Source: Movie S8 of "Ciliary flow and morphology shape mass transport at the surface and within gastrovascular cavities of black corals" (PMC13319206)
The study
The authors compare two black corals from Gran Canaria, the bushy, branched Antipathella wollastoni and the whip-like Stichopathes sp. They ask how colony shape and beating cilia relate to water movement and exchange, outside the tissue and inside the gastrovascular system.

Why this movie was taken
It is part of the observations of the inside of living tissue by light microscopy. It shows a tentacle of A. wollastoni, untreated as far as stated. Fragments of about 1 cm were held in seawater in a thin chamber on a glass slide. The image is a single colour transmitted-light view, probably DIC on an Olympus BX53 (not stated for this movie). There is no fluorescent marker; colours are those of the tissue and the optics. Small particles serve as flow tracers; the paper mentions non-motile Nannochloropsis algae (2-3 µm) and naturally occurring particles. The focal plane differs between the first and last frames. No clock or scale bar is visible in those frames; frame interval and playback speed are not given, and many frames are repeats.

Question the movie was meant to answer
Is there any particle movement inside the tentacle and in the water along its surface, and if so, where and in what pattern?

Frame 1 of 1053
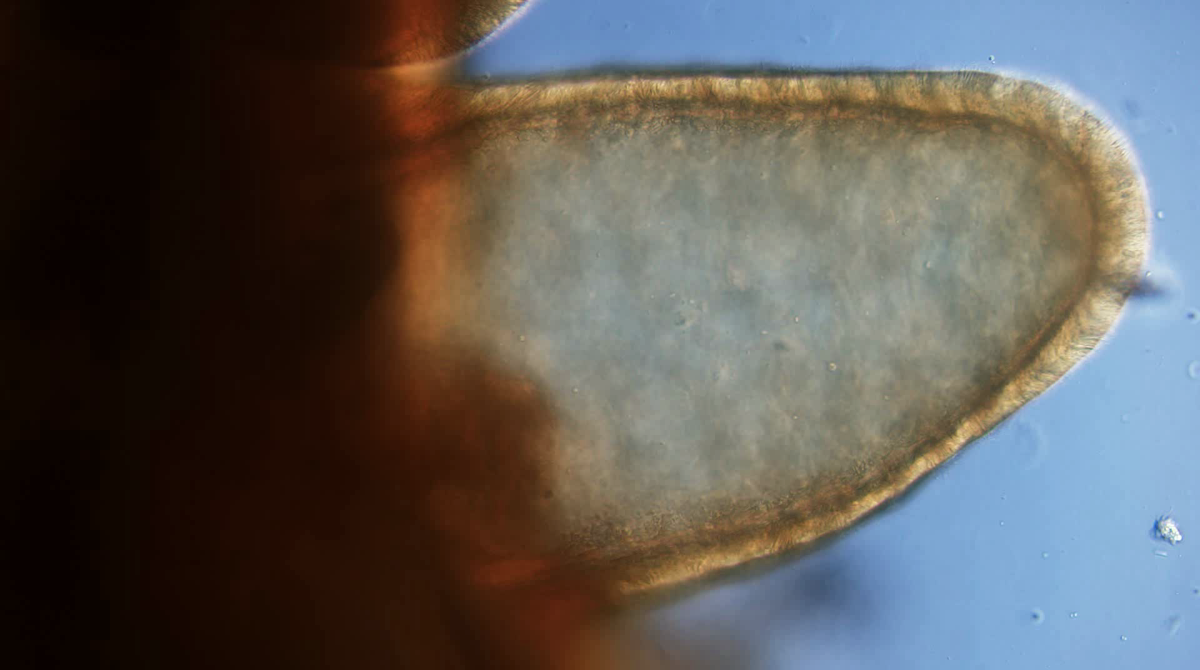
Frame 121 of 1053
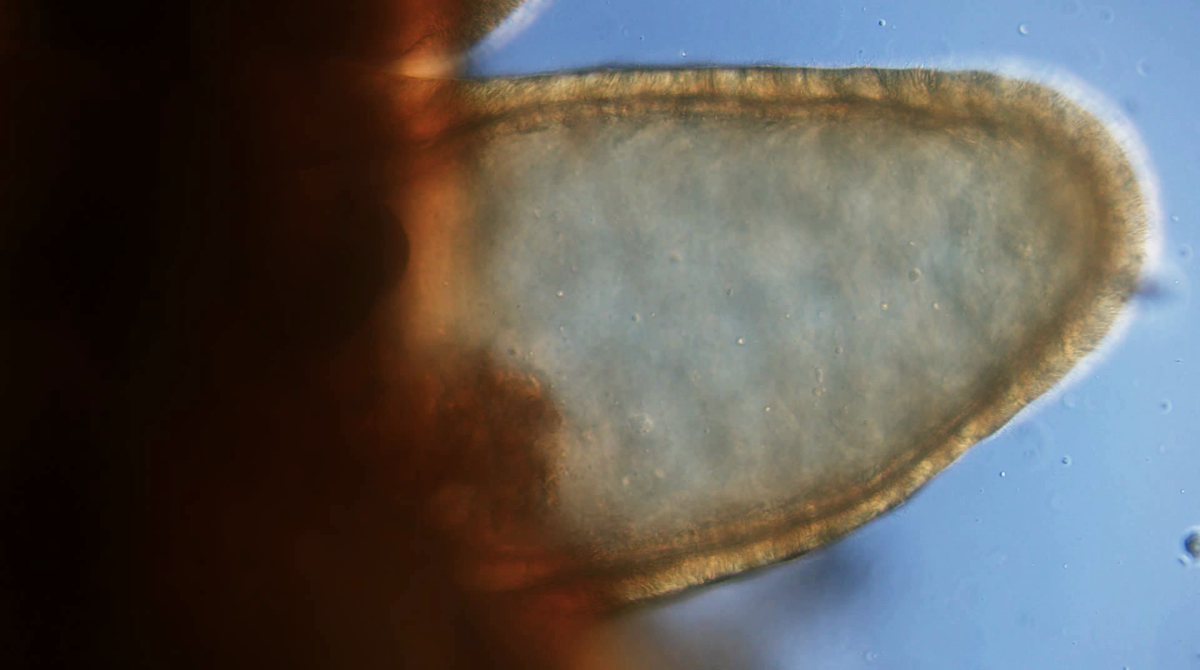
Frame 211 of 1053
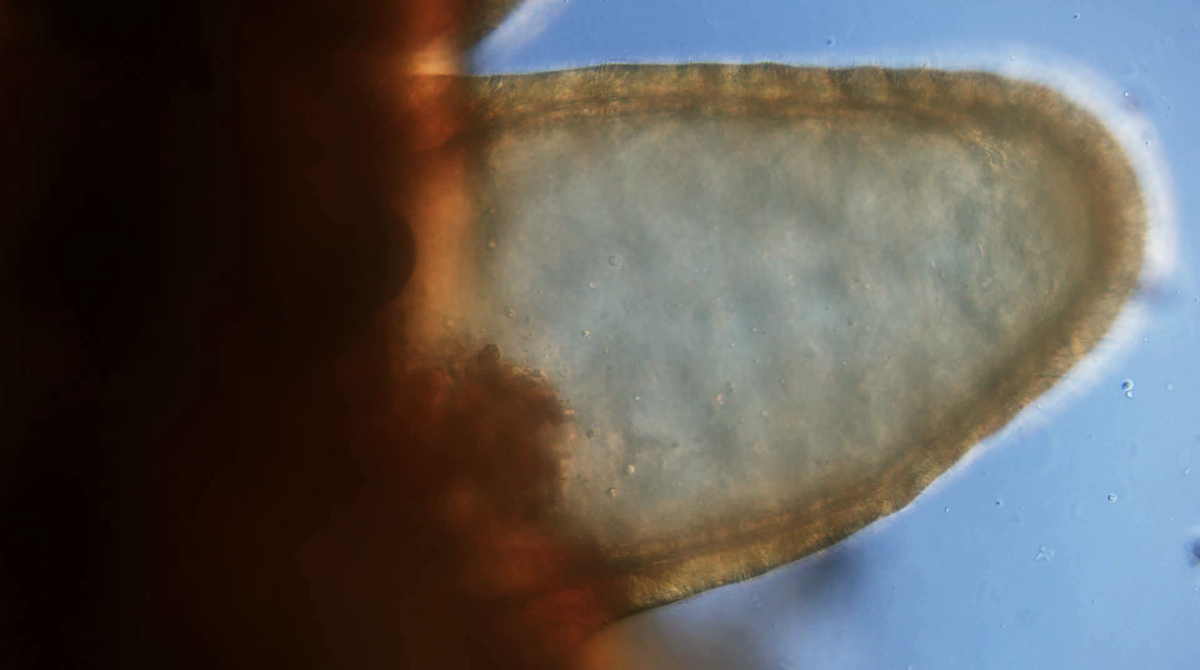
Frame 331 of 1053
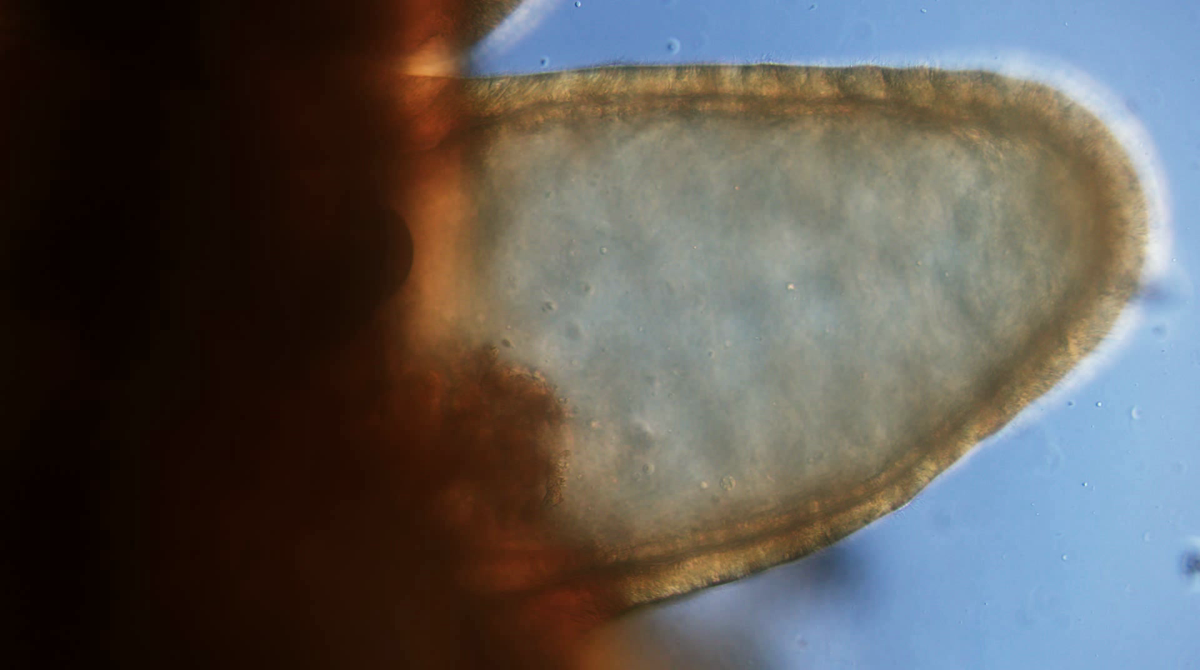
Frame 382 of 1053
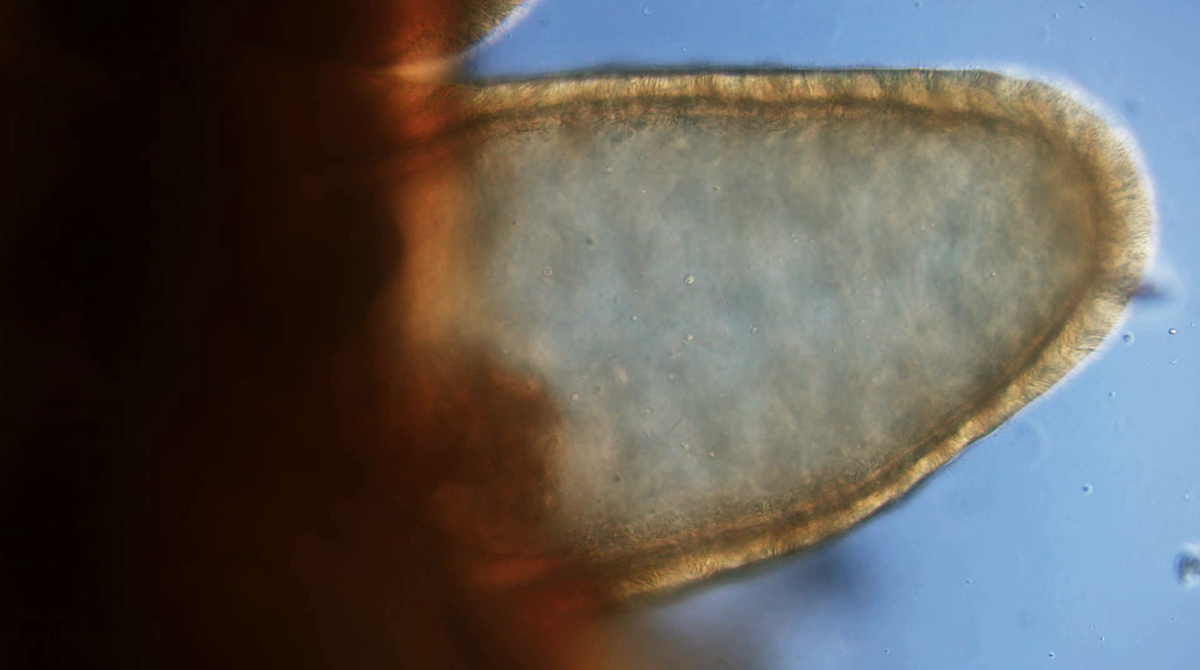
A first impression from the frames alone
Baseward and tipward lumen flow look unbalanced, so the return limb of the blind tube is mostly hidden. The notes follow a broad baseward stream through the middle and sloping-flank half at every focal level, even behind the facing wall after frame 727. The tipward particles are few, faint and confined to the straighter-flank side. A blind tube of constant volume must carry equal volumes both ways, so a fast or wide return stream must lie where focus rarely goes, for example against the far wall. The circulation is then probably a tilted three-dimensional loop, not a flat one. This would mean that opposite sides of the gastrodermis beat in different directions or at different strengths, a division into lanes that the background does not mention.

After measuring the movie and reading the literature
Flow in one coral tentacle changes with depth
In the one black coral tentacle filmed through several focal levels, fluid streams toward the base most strongly near one wall, more weakly toward the other side of the tube, and there begins to run back toward the tip, which suggests a depth-tilted loop whose main return path was not filmed.

What cannot be tested comes first. The far side of this tentacle was never filmed in focus, depth is uncalibrated, no internal cilia are resolved, and only one tentacle has a focal series. Where the return flow lies, and what drives it, remain inferences.

A coral tentacle is a blind tube opening into the polyp. If its volume is steady, as much fluid must move toward the tip as toward the base. The first reader saw mostly baseward motion in Movie S8 and inferred a hidden return. The excess is real in this one tentacle: tracking gave net baseward flow in 12 of 12 section-levels, 11 of them with an interval excluding zero.

It depends on depth. In the middle of the lumen net flow fell from -2.45 px per file frame at the shallowest usable level to -0.45 at the deepest; near the tip it ended at -0.23, compatible with zero. Revisits of a level broadly agreed, though one group ranged from -2.94 to -2.02.

The return is not wholly hidden, and here the first reader was wrong. At deep focus, about frames 190-310, tipward motion makes up 43% of positions in the tip third, 32% in the base third, and 25 of 29 beside the straight flank mid-tentacle. Some values break the trend: only 9% of middle-third positions are tipward even there, and the flank near the tip is not monotonic. The tracker sees tipward motion well, calling 201 of 204 exterior tracks along the straight flank tipward.

The simplest reading is one overturning cell tilted to the image plane, about 70% likely. Three points limit it. The tentacle is itself tilted, since its flanks are sharpest at different focal levels, so the tilt may belong to the mounting. Baseward motion behind the facing wall late in the movie rests on a few defocused objects. And opposite beating on opposite walls is unnecessary: in the zebrafish central canal, cilia mainly on one wall produce opposed lanes because the tube is closed.

A second A. wollastoni tentacle (S10) also carries both directions, but its first part is mostly tipward (40 of 56), and a large mass and a recording jump confound it. S9 could not be tracked. The depth pattern is therefore seen in one tentacle and tested in no other.

The paper reports bidirectional internal flow; Fig. 7A marks where particles moved, without direction or depth. What remains new is the depth pattern in a single tentacle. A calibrated focal series on several tentacles of known orientation, with gastrodermal cilia mapped, would decide whether the tentacle is truly sided.

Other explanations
1. Mounting tilt makes a loop that is symmetric or flat in the tentacle look depth-tilted (about 45% that it contributes; overlaps with the main reading). FOR: straight flank sharpest near frame 727, sloping flank near 573. AGAINST as the whole cause: baseward core flow at every level. Untested: orientation.

2. One-sided drive with passive return (about 40%). FOR: sufficient in the zebrafish central canal (PMC6989091). Cannot be separated here from opposite beating.

3. Detection bias or unfilmed fast wall stream (about 15% as the main cause of the imbalance). FOR: few fast chains; tracking near walls is poor. AGAINST: exterior control 201 of 204 and 296 of 353 tipward; tipward tracks found at deep focus.

4. Eddy driven by flow past the open base (about 10%). AGAINST: axial core velocity -2.8 to -4.2 mid-tentacle against -1.1 to -1.8 near the base at matched levels; adding the sideways component raises the base only to about 2.2.

5. Change with time rather than depth (about 5%). Revisits broadly agree but one group spreads by about two standard errors.

6. Net emptying or contraction (under 5%). Outline shift under 5 px; volume unmeasured.

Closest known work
Nearest opened: PMC13319206 (source): bidirectional internal flow in the same movie. Left as new: its arrangement across focal levels, in one tentacle.

PMC6989091 (opened, passages): polarised cilia mainly on one wall of the zebrafish central canal; closed geometry forces zero mean flow and so a return lane. Same principle, different animal and tube, with cilia data that are absent here.

PMC13111671 (opened, passages): cnidarian surface currents; cites Harmata 2013 and Gateno 1998 (not opened) for internal gastrovascular flow in octocorals and hydroids.

Abstract only: PMC7200650 (external coral vortices), PMC4659590 (hydroid gastrovascular flow).

Nine searches found no depth-resolved flow map of a coral or anemone tentacle lumen; older literature outside PMC was not reachable.

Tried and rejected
Ensemble PIV: dominated by static wall texture and its 2.2-pixel exclusion radius; it disagreed between two visits to a similar level, so not used for numbers. Fast-track search: 52 chains, too few to exclude a fast stream. Optical flow of the S10 mass: noisy and numerical output lost; rotation not used. S9 alignment: no usable lumen tracks. No conversion to um/s: no scale or frame rate for S8.

